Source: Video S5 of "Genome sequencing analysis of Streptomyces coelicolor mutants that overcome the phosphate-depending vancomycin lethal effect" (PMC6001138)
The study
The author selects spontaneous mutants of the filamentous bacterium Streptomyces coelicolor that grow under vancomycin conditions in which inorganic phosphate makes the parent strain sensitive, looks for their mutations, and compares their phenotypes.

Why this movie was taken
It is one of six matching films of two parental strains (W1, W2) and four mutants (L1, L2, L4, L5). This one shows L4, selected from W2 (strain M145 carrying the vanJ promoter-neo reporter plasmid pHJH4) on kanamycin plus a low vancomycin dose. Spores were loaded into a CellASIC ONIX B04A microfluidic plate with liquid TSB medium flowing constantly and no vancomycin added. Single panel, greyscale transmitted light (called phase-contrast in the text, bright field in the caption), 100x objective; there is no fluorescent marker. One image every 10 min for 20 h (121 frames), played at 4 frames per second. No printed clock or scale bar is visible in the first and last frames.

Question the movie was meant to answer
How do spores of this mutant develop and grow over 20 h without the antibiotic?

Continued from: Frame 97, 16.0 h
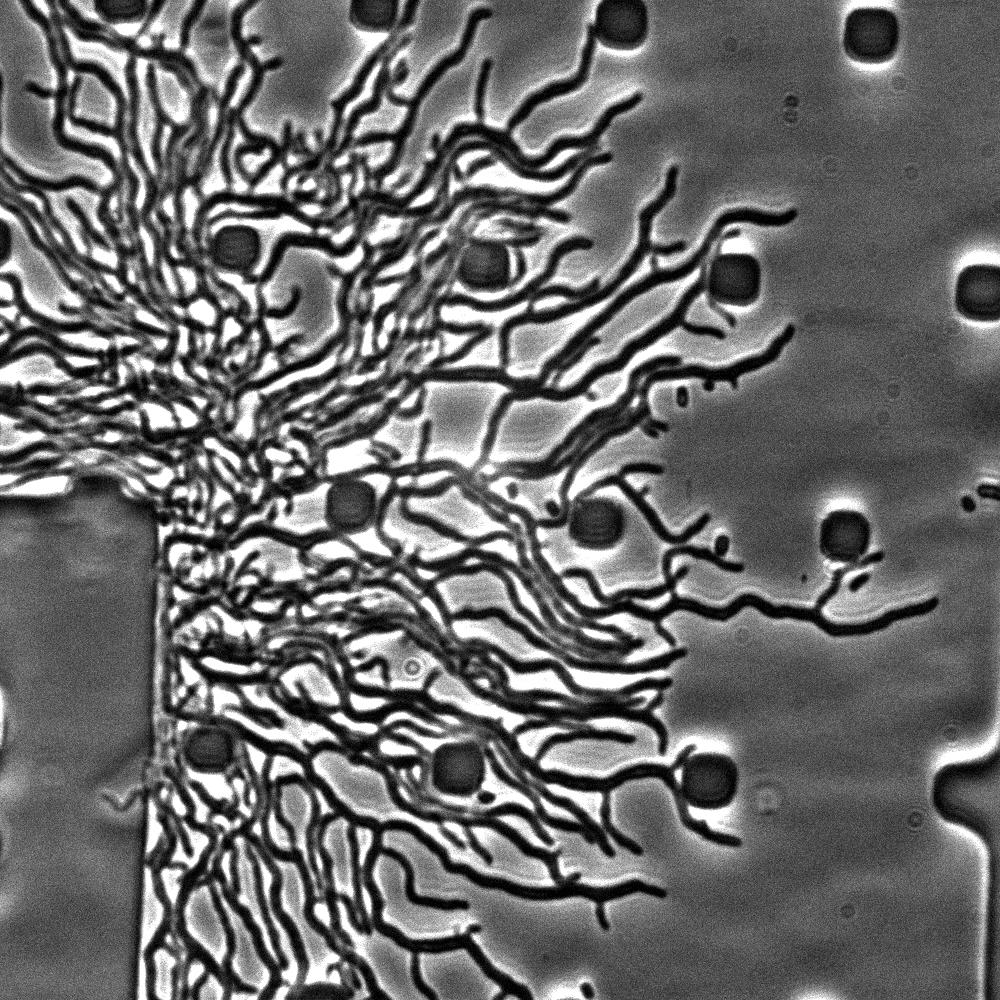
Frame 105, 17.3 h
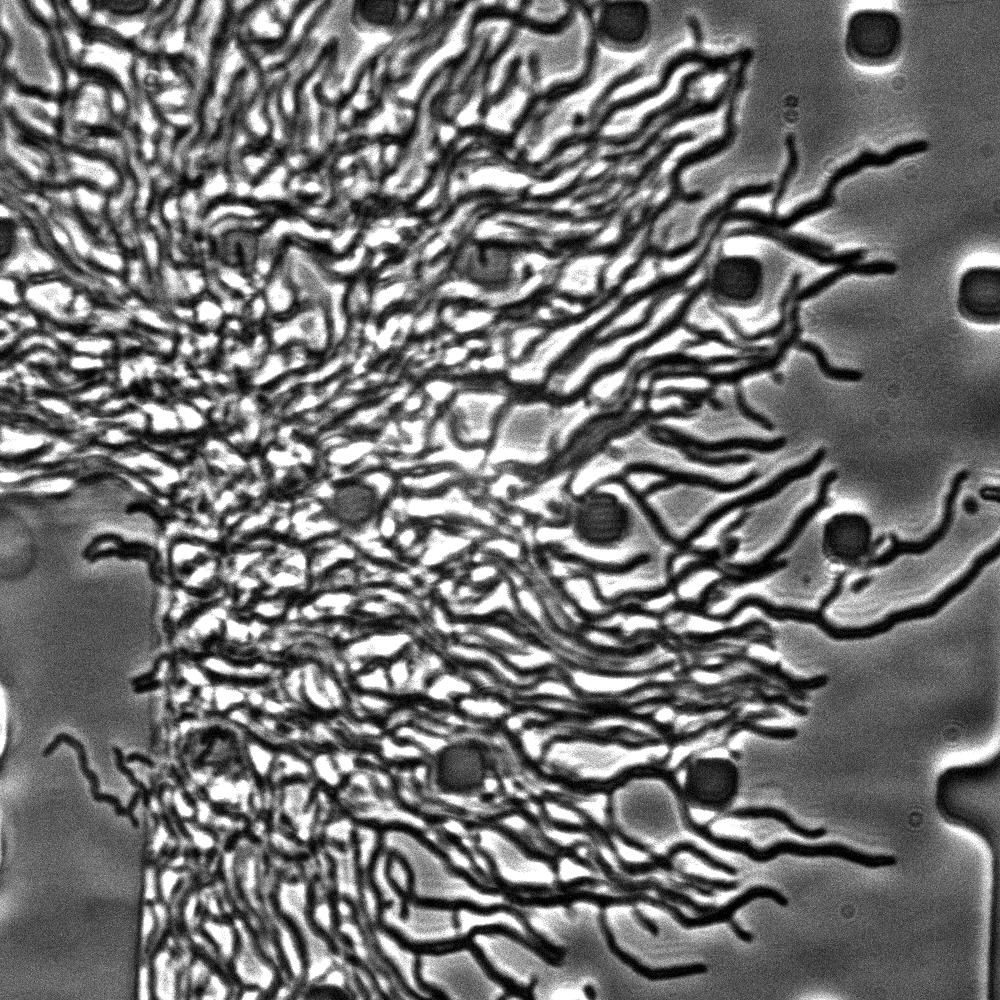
The mycelium now grows in thickness as well as outward, pushing into confined spaces. Hyphae cross the face of the lower-left post from about 16.5 h and of two upper posts from about 17.0 h, so tips have probably entered the thin gap between post and glass. The wavy strand under the left chamber wall lengthens and branches near its base, confirming it is a hypha. A second invasion starts near the wall's corner at about 16.3-16.5 h, and a third appears between them at about 17.0 h.

A faint outline surrounds each of the first two invasions, runs well ahead of the tips and merges by about 16.8 h, leaving a rounded patch that shrinks toward the wall's interior. Such a closed, moving border fits the device peeling off the glass in advance of the hyphae. Turgor, with wall synthesis at the tip, probably helps force it open, but crowding in the chamber or the pressure of the medium could also peel it.

Leading tips at the upper right, middle right and lower right each advance about equally, at close to their earlier pace, so interior crowding still does not limit the edge. The right-hand leader leaves the field near 16.8 h. Branches fill most remaining gaps; overlap hides the centre's true hyphal length. Spores still visible remain ungerminated.

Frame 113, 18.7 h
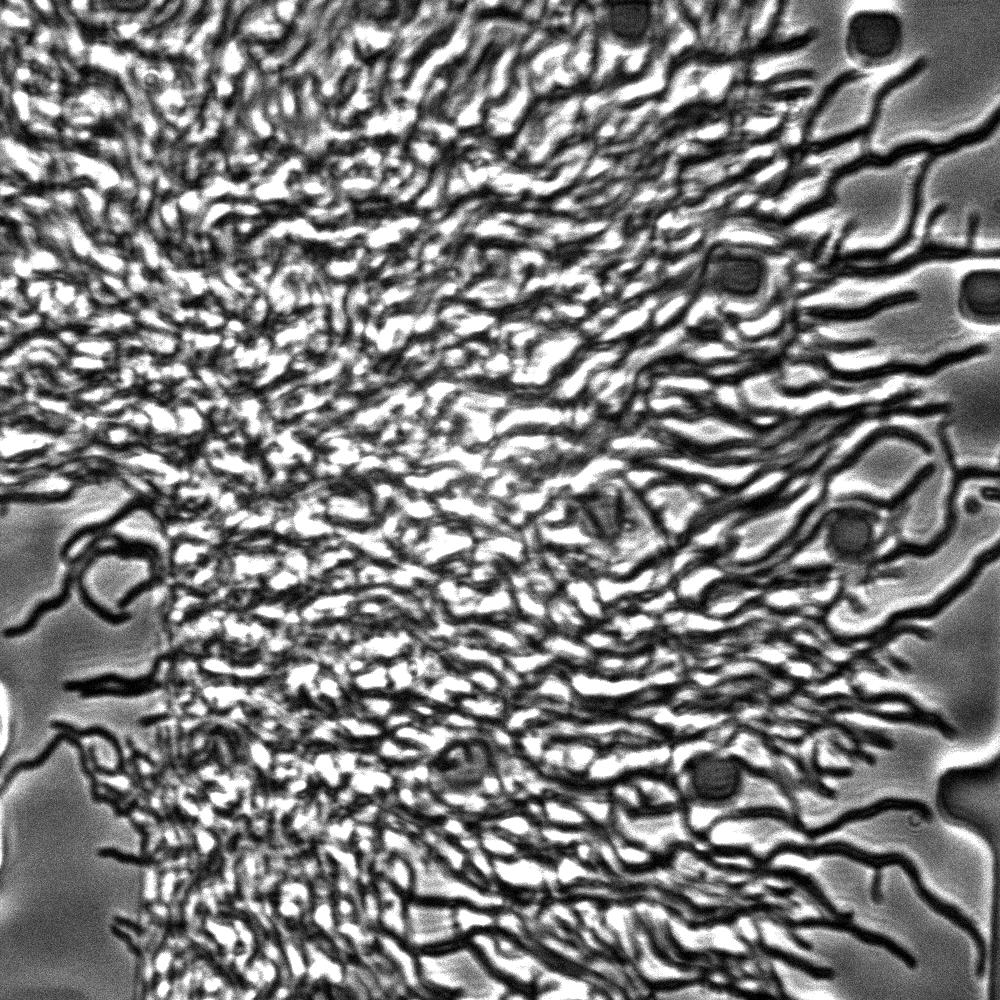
The mycelium is now thickening into a multilayered mat while its edge keeps advancing. Branches close most of the open pockets behind the front, and stacked hyphae blur the interior, so total growth can no longer be judged from visible length. The lower right leader gains about as much length before 18.0 h as after it, and a middle right tip does the same. Apical wall synthesis therefore still shows no sign of limitation, and new side branches form behind several leaders. By 18.7 h the lower right leader turns along the opposite chamber wall, deflected as the first germ tube was.

Confinement yields further. Hyphae form a V across the post right of centre from about 18.0 h, and posts nearer the front turn paler by 18.5 h. This supports local lifting of the device, although focus could contribute. Beneath the left wall, earlier invaders elongate, one curling into a loop, and two new ones enter lower down.

The overrun spores are now hidden, so their fate is unknown; those still visible in open medium remain ungerminated.

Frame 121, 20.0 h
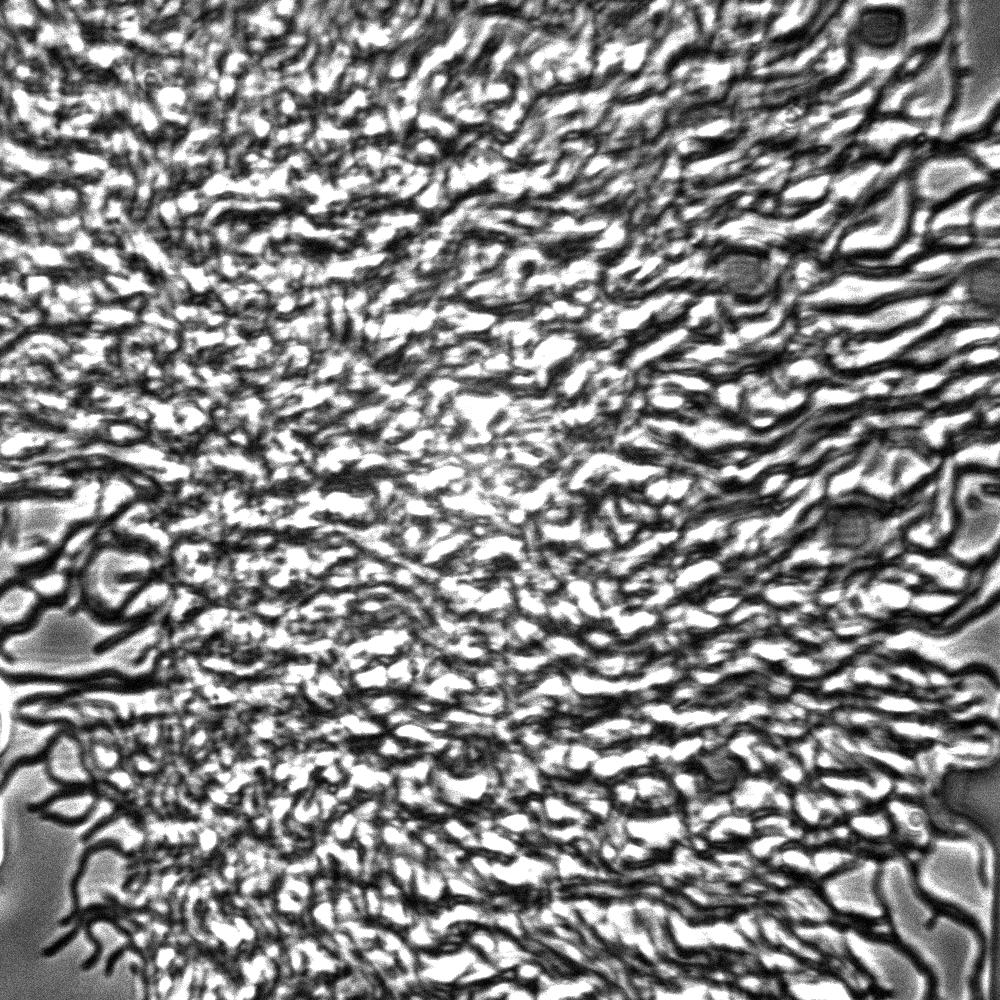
The mycelium completes its cover of the chamber: the remaining lanes at the right-hand front close as parallel hyphae lengthen and side branches bridge them. In the open lane beside the right post, tips keep advancing until about 19.3 h, so apical wall synthesis still works at the edge; afterwards crowding hides most tips and speed cannot be judged. One curved branch meets a neighbouring hypha by 18.8 h, and others reach the opposite wall's corner by about 19.5 h.

Growth in depth continues, with more posts paling or disappearing beneath hyphae. Under the left wall, the paired invaders elongate and the lower ones branch into tufts, so confined hyphae still establish new tips, probably through DivIVA.

No spore chains or widespread lysis are visible, consistent with vegetative growth in rich medium. A spore near the right edge remains ungerminated. Thus, L4 can germinate, extend and branch vigorously without vancomycin, though germination was rare here; whether its mutations alter these steps requires comparison with W2.

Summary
*Streptomyces* grows by inserting new wall at hyphal tips and multiplies its growth by making new tips, a process DivIVA is known to organise. Of about a dozen L4 spores, one visibly germinated. It lengthened by half with little widening by 2.5 h, sent a germ tube from its lower pole at 3.0-3.3 h and a second from the opposite pole at 5.3-5.8 h, and a third outgrowth arose beside the first tube's neck by 6.7 h. Side branches appeared from 8.0 h and were widespread by 12.5 h. Visible hyphal length rose three- to fourfold every 2.5 h between 5 and 12.5 h, mainly through new tips, while the upper and right-hand leading tips nearly doubled their speed over several hours before levelling off. Posts and walls deflected tips without stopping them. From about 15.5 h hyphae invaded the space beneath the left chamber wall, then stacked in depth and crossed posts. By 20 h a dense, multilayered mat filled most of the chamber, with no spore chains or widespread lysis visible.

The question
The movie answers this partly. It shows clearly how one L4 spore develops without vancomycin: germination from both poles (2.5-7.5 h), branching (8.0-12.5 h), edge advance (12.5-18.7 h) and a mat by 20 h. The matching W2 film helps. Tip speeds are similar, so L4 shows no obvious tip-growth defect, but at equal visible length L4 has about twice as many free hyphal ends, and its mat at 20 h is far denser. L4 may therefore branch more than its parent. At least five of about fourteen W2 bodies germinate, one already before the film starts, against one in L4. One small field per strain, uneven spore age and hyphae entering or leaving the field mean that neither difference can yet be assigned to L4's mutations. The film says nothing about growth under vancomycin.

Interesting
1. L4 branches densely: visible length grew nearly fourfold in the 2.5 h before 12.5 h, against about twofold in W2 late in the same period. A mutation affecting wall synthesis could make tips shed DivIVA clusters more often or let them mature sooner. I am fairly confident of the contrast between these two fields, not of its cause. Branch spacing in many L4 and W2 colonies, DivIVA-GFP imaging and return of the wild-type genes would test it.

2. Most spores stayed ungerminated in flowing rich medium, even when hyphae touched them. They could be deeply dormant or dead, and constant flow might wash away germination signals. Many spores in the W1 and L5 films also stay ungerminated, so this is not unique to L4. Viability staining, plating, and germination counts with and without flow would test this.

3. Hyphae entered the space under the left wall from about 15.5 h, and a faint outline spread ahead of them, as if the device were peeling off the glass. Growing tips may supply the force, but crowding or medium pressure could too. In the L5 film hyphae also pass under chamber walls, so this is not special to L4. Chambers of graded stiffness, focal stacks and osmotic reduction of turgor would test it.

